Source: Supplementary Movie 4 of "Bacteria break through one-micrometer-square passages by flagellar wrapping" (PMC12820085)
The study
The authors study how Caballeronia insecticola, a gut symbiont of the bean bug Riptortus pedestris with flagella at the cell pole, behaves in very narrow spaces. They built a PDMS microfluidic device (Q-1D) with straight, parallel channels about 1 µm wide and deep, mimicking a narrow passage in the host gut. Cells in medium with 0.4-0.5% methylcellulose (viscous) are dropped on glass and trapped in the channels when the device is placed on top; they are observed within 20 min.

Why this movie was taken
It shows a cheA deletion mutant (label ΔcheA), whose flagellar motor rotates continuously counterclockwise, for comparison with wild type filmed in the same device. Phase contrast, no fluorescent marker; single panel, with the channels running horizontally. Area 300 × 300 µm. The printed clock runs from 0.0 to 24.8 s over 125 frames, about 0.2 s apart.

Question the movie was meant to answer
How do cells of the cheA mutant behave in the narrow channels over about 25 s?

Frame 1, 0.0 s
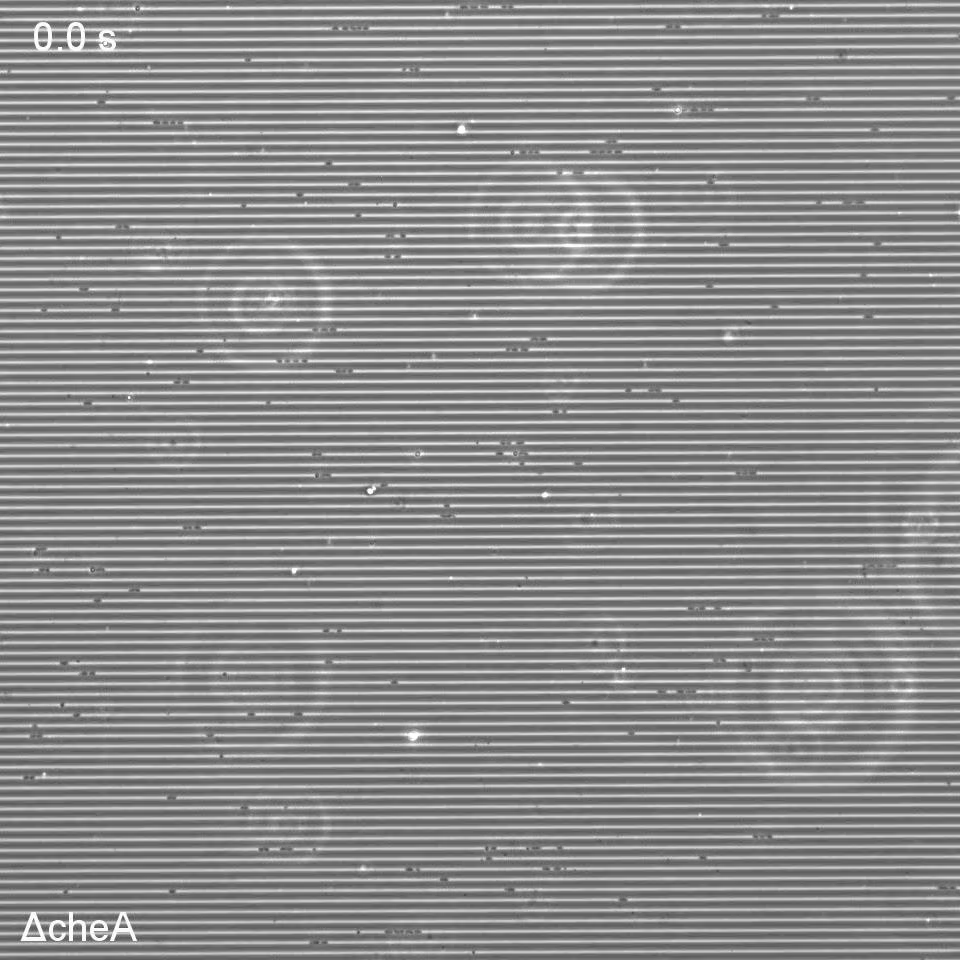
Caballeronia insecticola is a rod-shaped gut symbiont driven by flagella at its pole, and here its cells are confined in passages barely wider than themselves, in viscous methylcellulose, so they can travel along a channel but have almost no room to turn. In the bean bug, the symbiont must pass a similarly narrow stretch of gut.

In well-studied bacteria, the kinase CheA phosphorylates CheY, and CheY-P binds the motor and switches it to clockwise rotation. Without CheA, the motor stays counterclockwise, which in a polar swimmer usually means pushing from behind. In other work on this species, clockwise rotation lets the flagella wrap around the body and drive the cell the other way. The experiment therefore asks what a cell does in a tight passage when it cannot switch, and probably cannot back out.

The cells, dark in phase contrast, are scattered through many channels. Many are single, but others already sit end to end in rows of two to five or so. Such rows could be queues behind a stalled leader, unseparated daughters, or cells trapped together at loading. Flagella are not visible, and one frame cannot show which cells are swimming.

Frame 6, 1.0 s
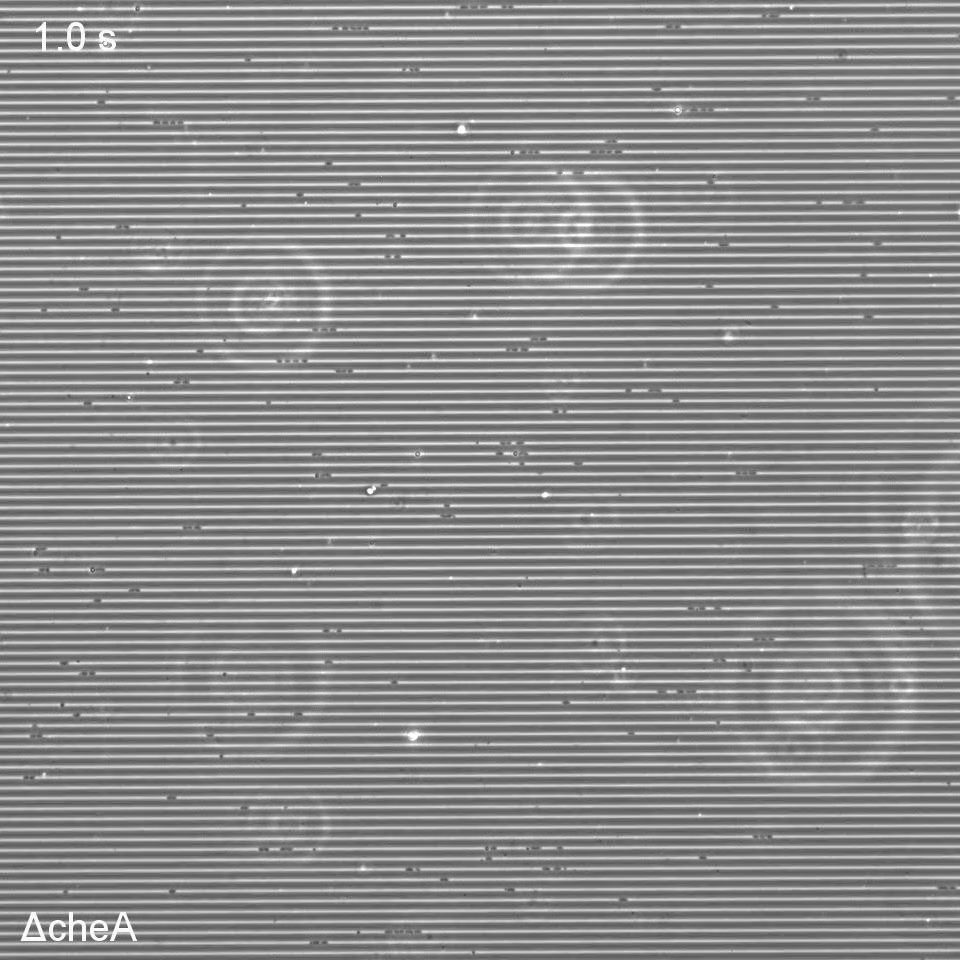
Over this first second, the ΔcheA cells make no clear progress along their channels. Single cells and end-to-end rows keep their places to well within a cell length, and I see no cell joining or leaving a row. In open liquid, flagellated bacteria commonly cover ten micrometres or more in a second, several body lengths, so most of these cells are not swimming effectively.

Lone cells with clear channel ahead are as still as those in rows, so a blocking neighbour cannot be the general cause. The counterclockwise motor may be turning without producing enough thrust to overcome wall drag in the tight, viscous channel, or the flagella may be jammed. Without a switch to clockwise, a jammed cell would probably have no way to reverse out. Cells stuck to the walls or with inactive motors would look the same, and one second is too short to exclude slow creep or occasional bursts.

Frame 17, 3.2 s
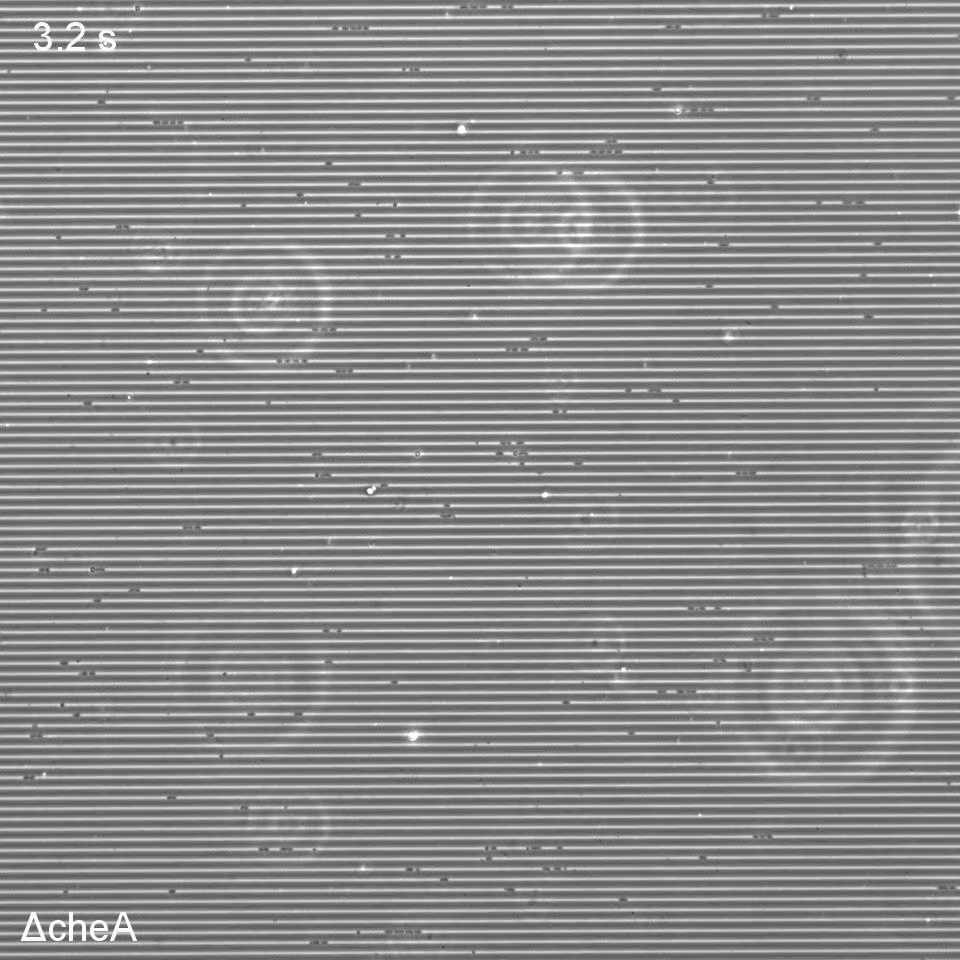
The ΔcheA cells remain stalled for another two seconds: single rods and end-to-end rows keep their positions to within about a micrometre, which puts any net drift of the cells I can follow below roughly half a micrometre per second. No cell makes a run, backs out, or joins a row. The earlier reserve about occasional bursts is therefore weaker, though slower creep remains possible.

The rows neither tighten nor spread, so rear cells are not visibly pushing those ahead. A motor locked counterclockwise should push steadily in one direction, so if these motors are turning, thrust and resistance have probably reached a standoff, with no switch to break it. Stillness alone does not show that cells are glued to the walls, since viscous methylcellulose and the close fit would also damp Brownian drift. Without visible flagella, a stalled cell and one with an inactive motor still look alike.

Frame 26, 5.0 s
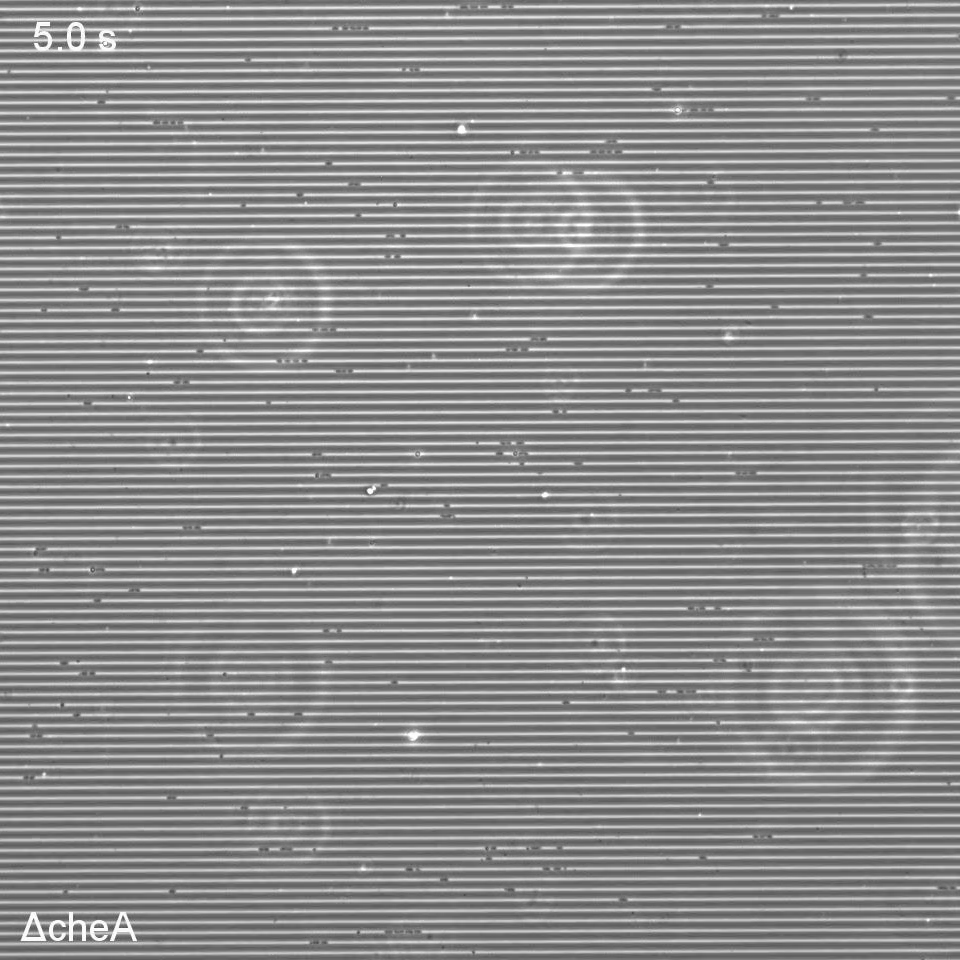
The ΔcheA cells stay stalled for another 1.8 s: the single rods and end-to-end rows hold their places to within about 0.2 µm, and the gaps between neighbours do not change. That lowers the ceiling on net creep to roughly 0.1 µm per second over this interval.

No cell makes a visible out-and-back excursion either, so the unchanged positions do not hide short runs that cancel out. This fits motors that cannot switch direction, but it does not show that they are turning: a cell pushing steadily against its channel and one with no thrust would both stay put. Confinement and viscosity alone are a poor explanation, because in the study's movie of wild type in the same kind of device most cells travel along the channels at a few micrometres per second and many turn back. One movie per strain still leaves room for a strain-specific difference other than motor switching, such as stronger wall adhesion.

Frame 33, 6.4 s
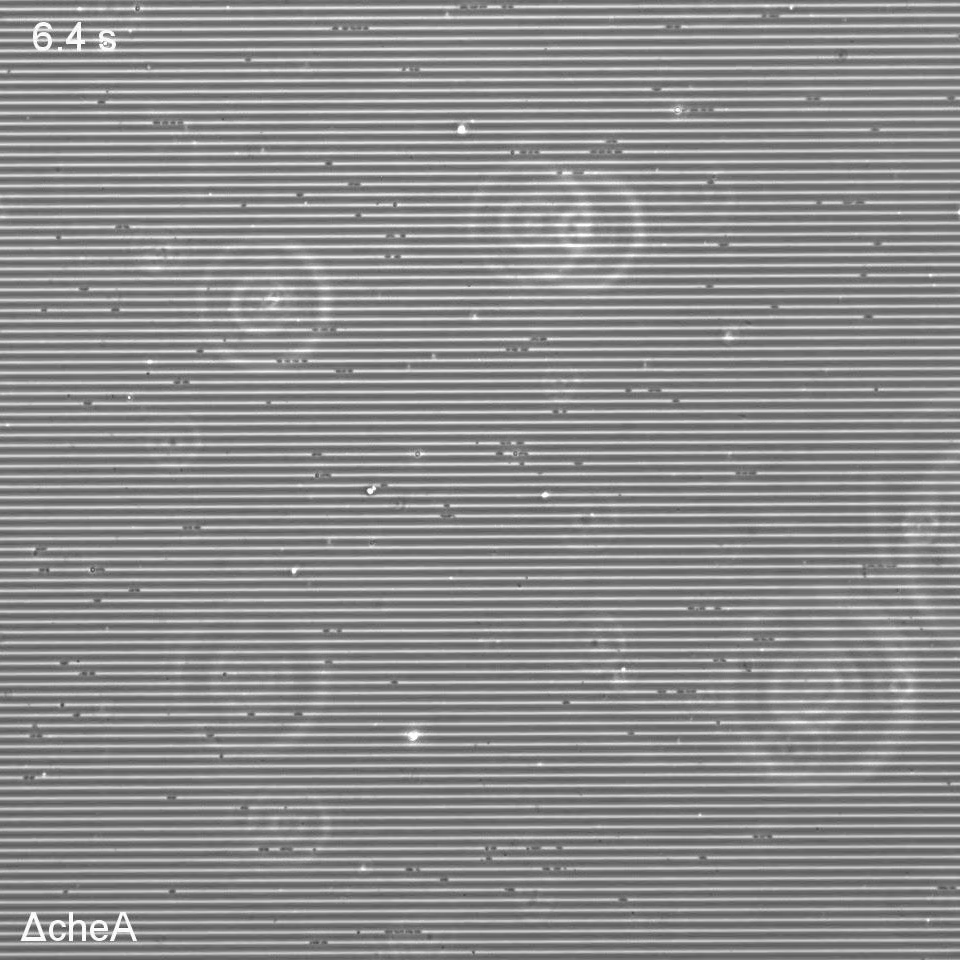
The ΔcheA cells remain stalled for another 1.4 s. The single rods and end-to-end rows keep their places to within about 0.3 µm, and no cell runs, backs up, or joins or leaves a row.

The new information is mainly persistence. A wild-type swimmer might clear a snag by reversing its motor, which a motor locked counterclockwise cannot do. Losing the switch need not remove every way out: in E. coli swarms, smooth-swimming ΔcheY cells that jam still back up, because the bundle rolls around the body and re-forms at the other end [PMC7326100]. That detour relies on flagella spread over the body. Here they sit at one pole and the channel leaves little space beside the cell, so it is probably closed, and the absence of any backing up agrees with that. The rows are also not growing, which argues against them being queues still filling from behind. Whether the motors still turn against the load cannot be seen in this movie.

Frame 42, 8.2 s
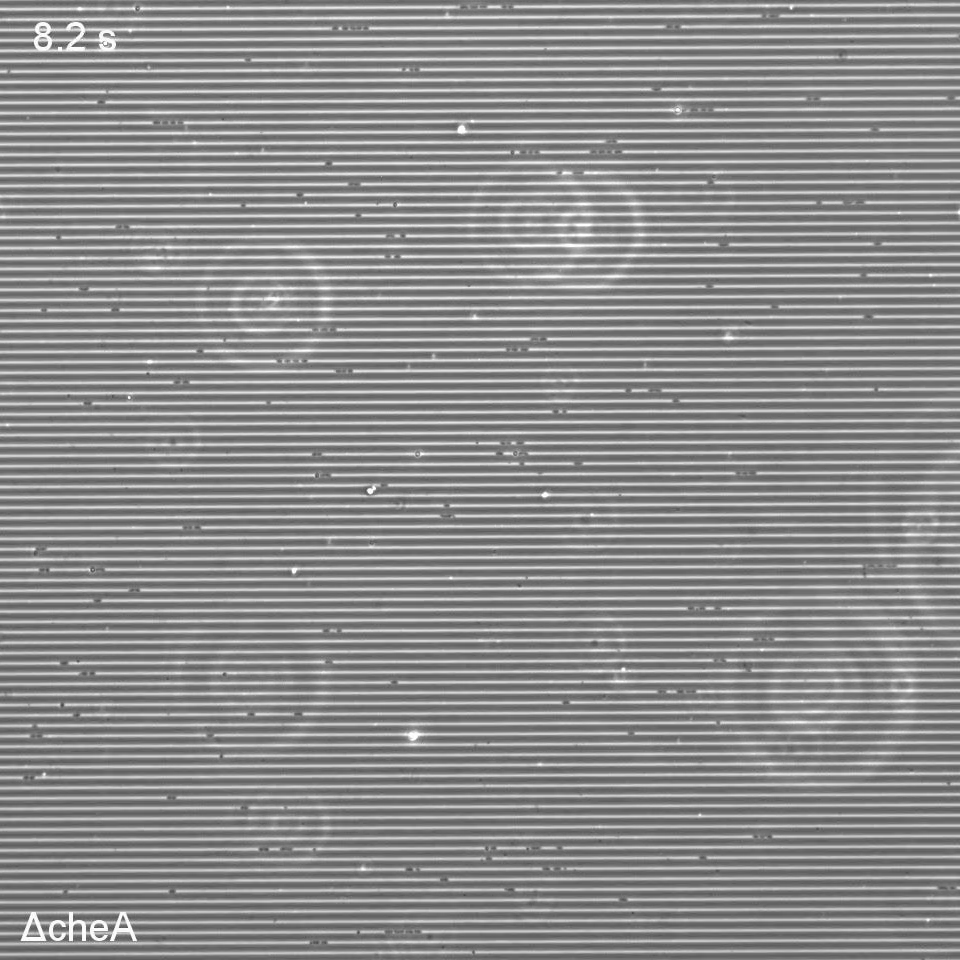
The ΔcheA cells remain stalled for another 1.8 s. The single rods and end-to-end rows stay within about 0.2 µm of their places, gaps between neighbours are unchanged, and no cell makes a run or backs up.

The number of cells now adds weight to the persistence. With a hundred or more cells in view for about 8 s, the population has had hundreds of cell-seconds in which to break free, and none has. Wild type in the study's companion movie sets a useful scale: its cells also stop in the channels, but many such stops end within about 3 to 8 s with a new run, often back the way the cell came. In the mutant, no stall of that kind has resolved. A motor that cannot switch to clockwise, and so probably cannot wrap its flagella or reverse, would explain the missing releases. Wall adhesion or inactive motors could also do so, but only if they affect the mutant far more than wild type.

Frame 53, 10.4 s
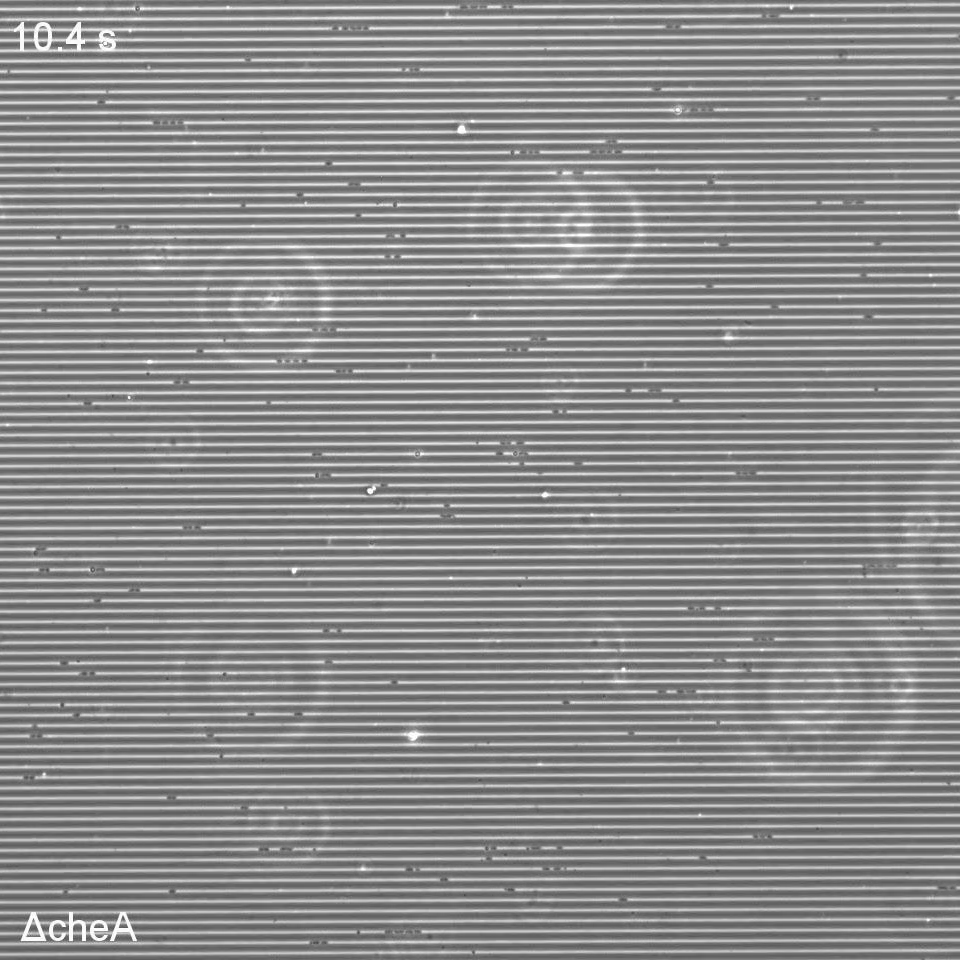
The ΔcheA cells remain stalled for another 2.2 s, with no visible release, reversal, or change in the rows. The lone rods and end-to-end rows stay within about 0.1 µm of their places, so net creep over this interval is below roughly 0.05 µm per second.

The stall has now lasted over 10 s, long enough for wild type running in such channels to cover some tens of micrometres. If this state also arose in the host's narrow gut passage, a stalled cell could probably block those behind it, because neither has room to pass or turn. The movie does not show such a blockage forming, since no moving cell arrives behind a stalled one. Nor is the block absolute in the animal: a cheA insertion mutant of this symbiont reaches the bean bug's symbiotic organ late and competes poorly, but in the end fills the crypts about as well as wild type [PMC13689054]. The gut passage, a few micrometres wide and filled with mucus-like material, may therefore be more forgiving than these rigid channels, or rare cells may suffice.

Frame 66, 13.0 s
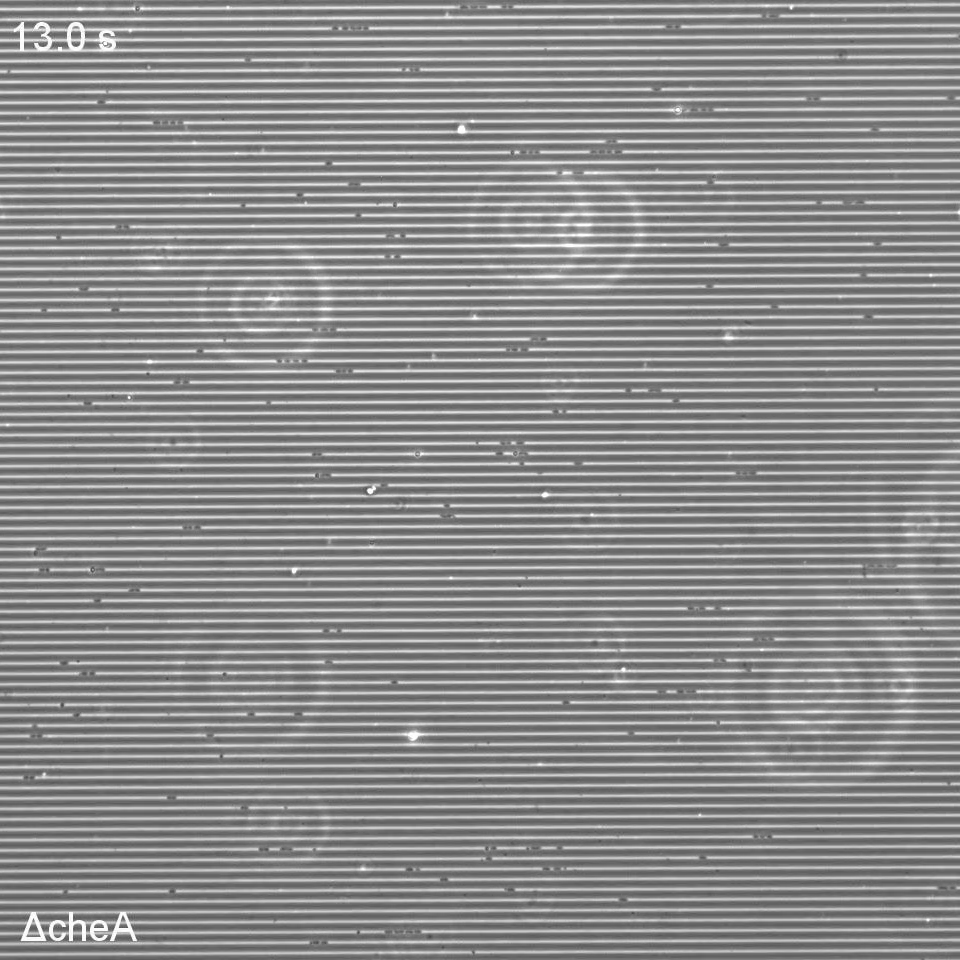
The ΔcheA cells remain stalled for another 2.6 s, now past the halfway point of the movie. The lone rods and end-to-end rows stay within about 0.1 µm of their places, which puts net creep below roughly 0.03 µm per second. No cell runs or reverses, and the spacing within rows is unchanged.

The stall may have been set before filming. Cells are recorded up to 20 min after loading, so a mutant that could only push one way had time to swim until it jammed, and then probably had no reversal to free it. That history has a visible precedent: in the study's movie of labelled flagella, one ΔcheA cell in the same kind of channel creeps forward about 1.2 µm in its first second or so and then stops, with its flagellar bundle still turning behind it. The present movie would then show the end state and not the jamming itself. Cells pressed into the channels at loading and never able to swim would leave the same pattern, so continued stillness does not tell these histories apart.

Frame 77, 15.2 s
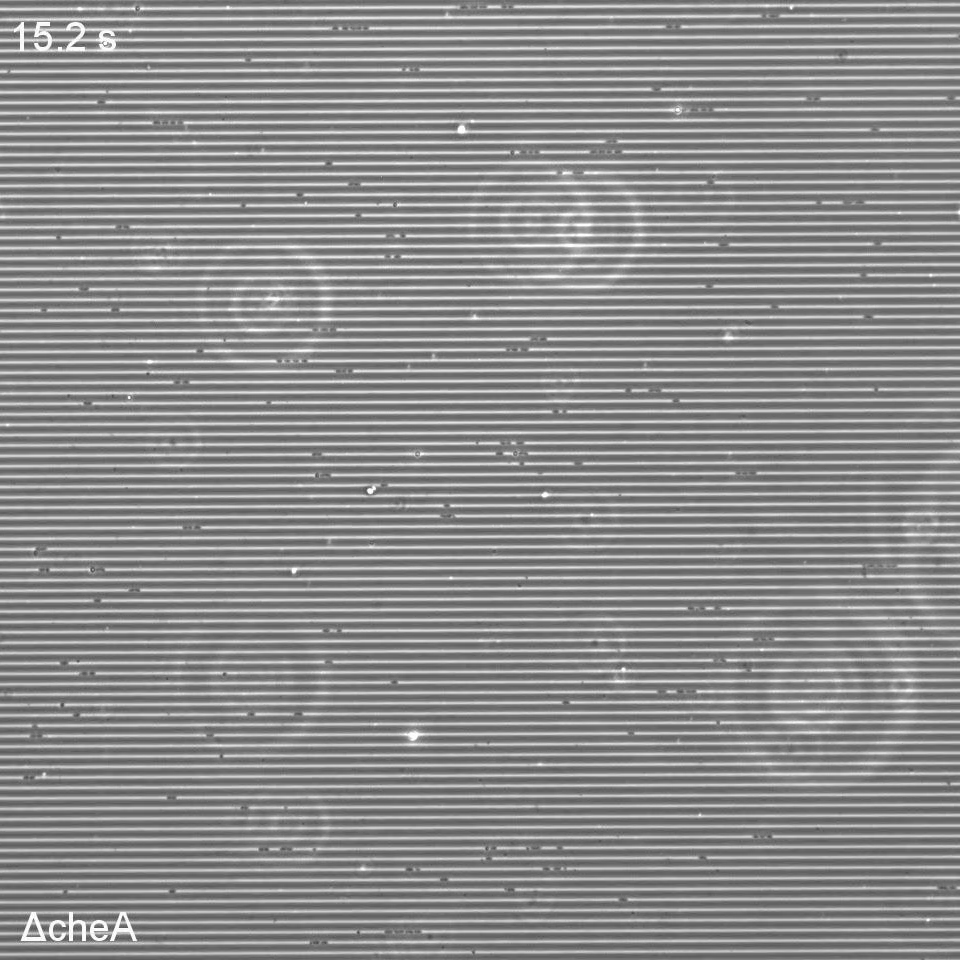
The ΔcheA cells remain stalled for another 2.2 s. The lone rods and end-to-end rows stay within about 0.1 µm of their places, with no release, reversal or exchange between rows, so net creep is below roughly 0.03 µm per second.

Even the small gaps within rows persist. Many are only about 0.3 to 1 µm wide, close to what phase contrast can resolve, so some neighbours may already touch at their poles and have nothing left to close. The wider gaps are more telling: an effective push from behind should have shut them. In the study's movie of labelled flagella, a stalled ΔcheA cell trails a bundle of several micrometres behind its body. Such a bundle cannot lie extended in a gap this short, so within rows the flagella must point away from the neighbour, be squeezed alongside it, or be missing. Crowding of that kind could waste thrust in a row, but lone cells with open channel are just as still, so it cannot be the general cause. Whether motors turn in these particular cells still cannot be judged.

